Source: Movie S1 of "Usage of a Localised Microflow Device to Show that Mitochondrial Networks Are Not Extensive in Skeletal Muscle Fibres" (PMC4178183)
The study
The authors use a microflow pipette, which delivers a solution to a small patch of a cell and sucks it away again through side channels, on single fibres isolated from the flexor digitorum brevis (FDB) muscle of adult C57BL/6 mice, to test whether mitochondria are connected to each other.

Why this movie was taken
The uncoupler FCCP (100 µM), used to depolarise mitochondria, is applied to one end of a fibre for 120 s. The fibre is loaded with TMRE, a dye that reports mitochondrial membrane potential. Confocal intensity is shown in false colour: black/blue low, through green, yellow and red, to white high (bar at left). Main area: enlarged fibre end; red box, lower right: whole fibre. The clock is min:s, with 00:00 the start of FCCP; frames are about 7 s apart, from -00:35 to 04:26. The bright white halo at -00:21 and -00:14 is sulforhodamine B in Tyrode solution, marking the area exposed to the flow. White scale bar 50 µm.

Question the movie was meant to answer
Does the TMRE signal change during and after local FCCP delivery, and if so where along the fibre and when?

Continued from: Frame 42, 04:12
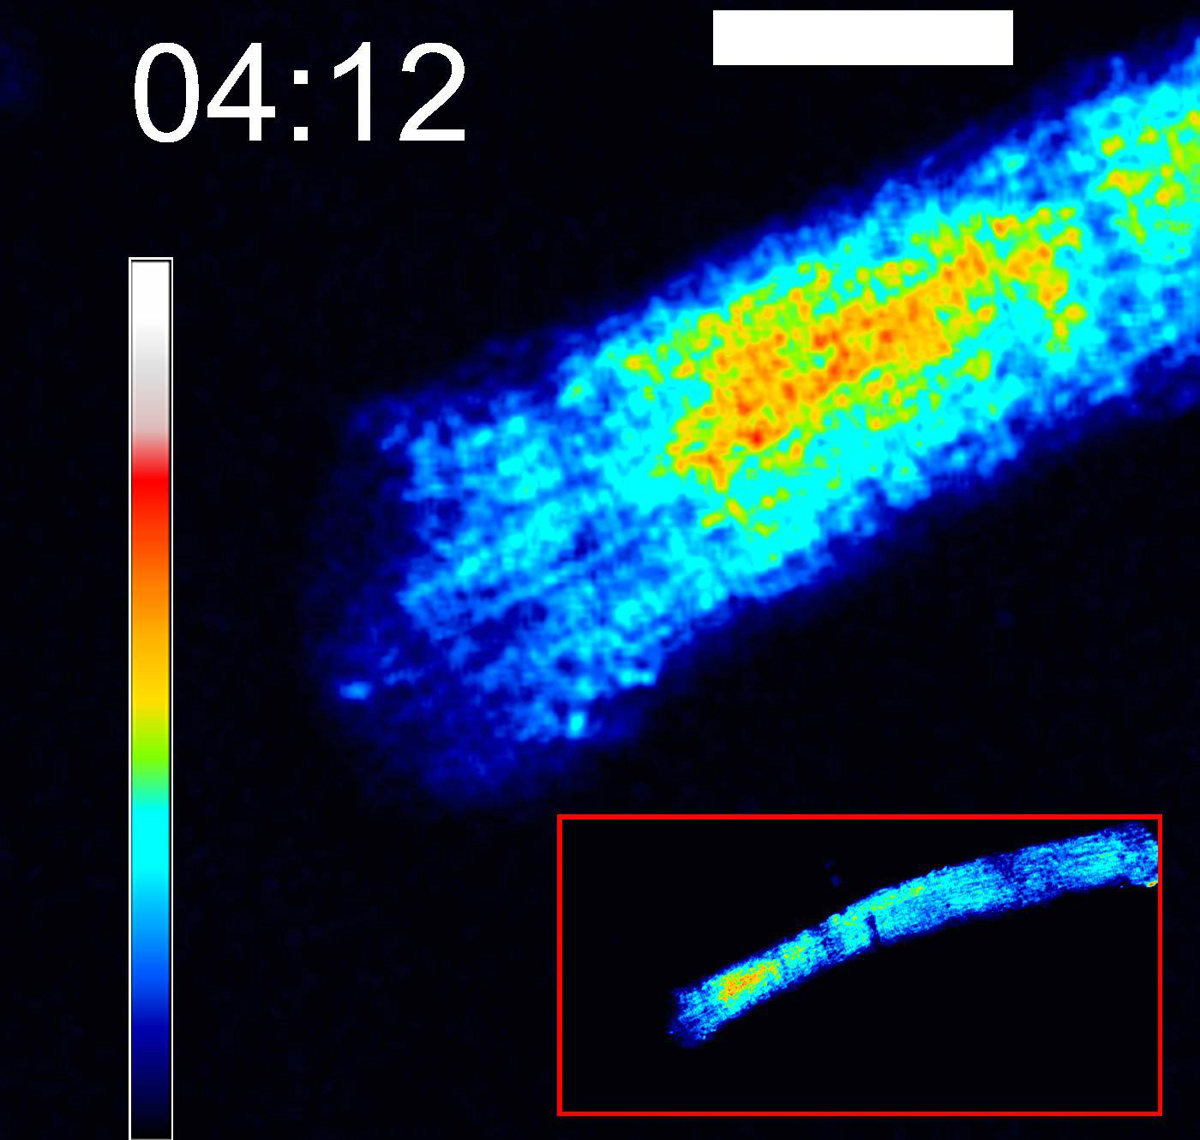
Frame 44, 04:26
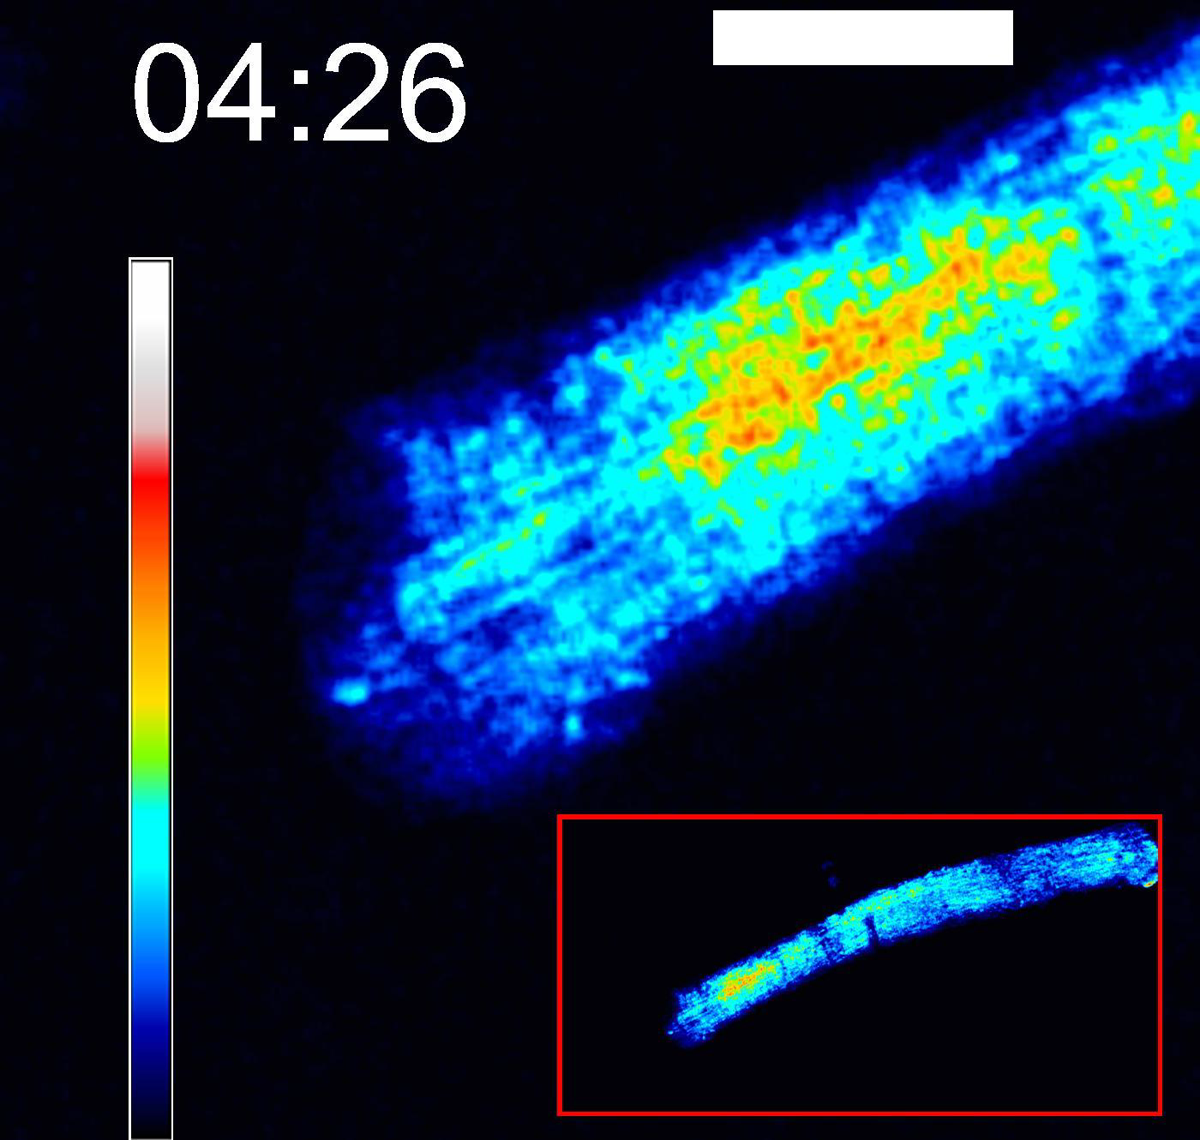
The treated end reads abruptly brighter, but how much of this is mitochondria regaining potential is uncertain. Between 04:12 and 04:19 the whole fibre shifts by about 1 µm, and in that same frame TMRE rises by roughly 20-35% in the central and tip-side rows and by half in the tip spot, while one margin and the core dim by several per cent. The new level persists at 04:26. A gain that is strongest in mid-fibre, absent or reversed toward the margins and simultaneous with movement suggests that a slightly different layer of mitochondria came into focus. Faster repolarisation of the central rows, as FCCP leak falls and respiration draws dye back in, may contribute but cannot be separated from this.

The brightened central row, with a streak roughly 15-20 µm long, is therefore weak evidence for coupling along its length. Its neighbours on the tip-spot side rise too, while those toward the opposite corner do not.

As the movie ends, almost two and a half minutes after delivery, TMRE at the end is still below its original level, about half to two-thirds of it depending on which reading is trusted, and the far fibre remains energised. Depolarisation was therefore local and partly reversible, arguing against fibre-wide electrical continuity but not against small connected clusters.

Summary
In this FDB fibre, mitochondria packed along the myofibrils pump protons, and the resulting potential holds TMRE in the matrix. From -00:35 to -00:07 they stay energised, even after marker-only flow. FCCP, from 00:00, short-circuits that potential at the exposed end: the tip spot is gone by 00:07, and TMRE is low over about 20 µm by 00:21. The limit of loss first moves at about 1.4 µm/s, then slows; by 02:06 half-loss lies about 30 µm in and partial loss reaches about 55 µm. A band of TMRE about 10-15% above baseline travels inward ahead of it, from about 40 to 85 µm. Diffusing FCCP, held back by membrane binding and washout, probably sets this graded border.

After delivery stops at 02:00, the tip spot returns faintly at 02:20 and rows from 02:34, the central row back to its original end by 02:48 though much dimmer. TMRE recovers to about half to 60% of baseline 15-40 µm from the tip by 04:12, and less at the very end. Respiration evidently restarts in many mitochondria. Meanwhile partial loss creeps on to about 65 µm.

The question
Yes, TMRE changes, and the movie shows clearly where and when. Loss begins at the treated end by 00:07, stays within tens of µm of it throughout (compare -00:07 with 01:24), and partly reverses in place from 02:20 (02:48, 04:12). The far fibre shows no sustained loss and the core none either; the core even gains somewhat.

Whether mitochondria are connected is answered only partly. The result argues against a fibre-wide, well-conducting network, which should share depolarisation quickly. It cannot exclude small clusters or weak coupling, because FCCP itself spreads and brief depolarisations may go unseen at 7 s per frame. Small clusters are plausible: electron microscopy of glycolytic muscle finds physically joined subnetworks of only a few µm³ (PMC6269443). The paper's second movie, with FCCP on the side of a fibre, shows the same local loss with raised TMRE on both flanks, but hardly any recovery by 04:12.

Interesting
1. Freed dye seems to move. Haze in the mitochondria-poor rim doubles by 00:28, is back to its pre-drug level by 02:06, and falls below it by 02:48 as rows recover, while the raised band travels inward. Dye probably enters the cytosol and is taken up by polarised mitochondria. Moderately confident; out-of-focus light and dequenching could contribute. Test: add a cytosolic volume dye and repeat with different TMRE loads.

2. Mitochondria about 50-75 µm in keep losing TMRE for some 90 s after delivery ends, while the end recovers. Residual FCCP may spread inward, or dye may shift toward the recovering end. Moderate confidence in the loss, low in its cause. Test: vary the FCCP dose and washout time, and use a less mobile potential indicator.

3. The central row and tip spot brighten abruptly at 04:19, but the fibre shifts about 1 µm in the same frame, so a change of focal layer may explain it. Low confidence that it is repolarisation or coupling along a row. Test: image z-stacks faster, depolarise single mitochondria with a laser, and check matrix continuity with photoactivatable GFP.

